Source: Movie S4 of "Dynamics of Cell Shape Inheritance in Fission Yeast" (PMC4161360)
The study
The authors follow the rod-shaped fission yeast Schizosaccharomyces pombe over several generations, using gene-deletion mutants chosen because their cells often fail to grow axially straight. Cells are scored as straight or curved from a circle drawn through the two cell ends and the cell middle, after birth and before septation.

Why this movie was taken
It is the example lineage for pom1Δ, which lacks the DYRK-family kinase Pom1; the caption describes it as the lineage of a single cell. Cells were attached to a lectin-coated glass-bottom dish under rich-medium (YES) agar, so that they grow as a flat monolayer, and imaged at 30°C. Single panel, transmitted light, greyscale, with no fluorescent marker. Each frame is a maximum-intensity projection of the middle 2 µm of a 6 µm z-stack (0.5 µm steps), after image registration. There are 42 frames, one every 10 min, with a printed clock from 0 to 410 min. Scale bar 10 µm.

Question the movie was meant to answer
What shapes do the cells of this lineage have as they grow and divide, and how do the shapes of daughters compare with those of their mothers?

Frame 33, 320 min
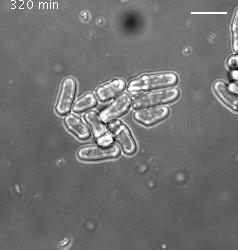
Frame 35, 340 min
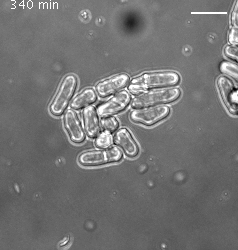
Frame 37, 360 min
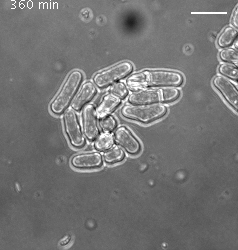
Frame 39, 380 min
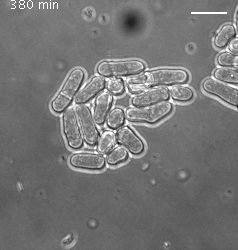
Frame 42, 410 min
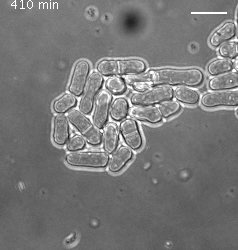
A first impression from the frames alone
A cell goes from birth to septum with almost no measurable lengthening. Seen: this rod is about 8-9 µm long when it separates by 340 min, looks about as long at 370 and 390 min, and carries a near-central, double-lined septum at 410 min. Its own septum-to-septum interval is about 100 min, so it had time to grow, while other rods of similar birth length gained several µm before septating. Established: loss of Pom1 weakens the Cdr2-Wee1 restraint and lets cells enter mitosis short, but cells normally still grow between divisions. Inference: mitosis here may have been timed by something other than added length, such as elapsed time, or the cell may gate on surface area or volume because it is rather wide. It also has one of the two most central septa noted, which would fit a cell with no strongly growing tip to bias Mid1. A hidden change in tilt is the main rival explanation.

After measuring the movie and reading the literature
A yeast cell divides again without getting longer
In one family of fission yeast lacking the Pom1 kinase, 1 of 13 measured cells made its division wall about 100 minutes after its mother did while gaining no measurable length, whereas the other 12 gained roughly 3 to 7 micrometres.

What cannot be settled comes first: the movie is a flat projection, so true length is untested, and this is one cell of one mutant family.

Fission yeast normally lengthens by several micrometres between divisions. Of 13 completed cycles measured here, 12 did, by 2.8-7.3 µm; one did not. It is the long lower daughter of a bent mother whose septum appears at 310 min. From separation at 340 min to its own septum at 410 min, its wall-to-wall length is flat at about 9.5 µm. Counted from 330 min, before separation, it reads 8.9, and two outline methods give +0.6 and -0.6 µm, so the honest value is zero within about 0.6 µm. The septum is straight, transverse and present only in the last frame. Its interval of about 100 min lies within the 100-140 min read by eye in six relatives. Another relative grew about 3.6 µm in the same hour, so the medium had not failed.

Tilt is the main rival. Hiding 2 µm would need about 45°, and known tilted cells in this movie show one glaring, defocused end; this cell's two halves match at septation. A hidden 0.5-1 µm remains possible, because it turns at 380-390 min. Broadening is also possible: the inner-edge area rises by 30%. But the dark-rim area does not change, the focus shifts, and the width measure failed on a control cell.

Why it divided cannot be told. It was born fourth longest of 13, and it septated shortest of 13, so it had not reached the usual length. But the three cells born longer all grew, so birth size alone is not the reason for its idle tips. Time, area and volume as triggers were not tested; the two area measures point in different directions. That Pom1 loss is responsible is also untested.

The source paper pools length and cycle time per genotype in Fig 1F and does not show this event in the figures and supplements opened. Its tip1Δ table has 14 of 14 cells lengthening, and none like it was noticed by eye in wild-type and tea4Δ movies, not fully tracked. The nearest opened paper models a few cells dividing without growing and calls for a minimal timer; another cites two-slope size control in pom1Δ. Wood and Nurse 2013 could not be opened. This is one clean example of a known kind of rare event, worth a z-stack and many cells before more is said.

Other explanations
Progressive vertical tilt hiding growth, about 20%. For: neighbours are tilted; the cell turns about 20° and loses its shoulder view at 380-390 min. Against: hiding 2 µm needs about 45° (calculation), with one end out of focus; at 410 min the halves match (mean grey 145 and 137), against 151/228 and 143/179 in two known tilted cells. That test has only two positive controls and cannot exclude a hidden 0.5-1 µm.
Growth in width or upward instead of length, about 15%, may coexist. For: inner-edge area +30%, narrow end +0.5 µm. Against: dark-rim area unchanged, shoulder not wider, and the width measure failed on D2a.
Packing blocks growth, as cause of the idle tips; overlaps with the main account and is untested. For: neighbours touch the inner end. Against: the outer end faces open agar and packed neighbours grew.
Identity error, or the line is not a septum, under 5%.
A surface-area or volume gate: neither supported nor excluded. Inner-edge area at septation (30.0) is near the lowest relatives (D2 31.3, D1 31.8), but dark-rim area (35.4) is below them (45.6, 42.4).

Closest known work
Nearest opened: PMC6488275 (passages). Its division-probability model 'allows some cells to divide without growing, albeit in small numbers', so a minimal timer is also needed. Same: division without growth. Differs: a simulation, not pom1Δ. What is left as new is only one filmed example.
PMC6345630 (passages): two-slope size plots in cdr2Δ, cited also for pom1Δ; large-born cdr2Δ cells nearer adder/timer. Differs: population slopes, not zero gain.
PMC3956294 (passages): surface area as size measure.
PMC13008265 (passages): area, volume and time inputs through Cdr2, Cdc25 and Cdc13.
PMC8221806 (passages): tip growth stopped by drug while density rises; cdc16 small compartments that hardly grow.
Not readable: Wood & Nurse 2013, PMC3865018, the paper most likely to contain such pom1Δ points.

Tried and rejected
Septum misread: rejected. Colony-wide slowdown: rejected, D2a grew 3.6-3.8 µm in the same hour. Large birth size as sufficient cause: rejected, 3 of 3 longer-born cells grew. Widening as proven: rejected, focus change and failed control. First C1a outline was wrong and was remeasured. Strong tilt: not supported, but small tilt not excluded.

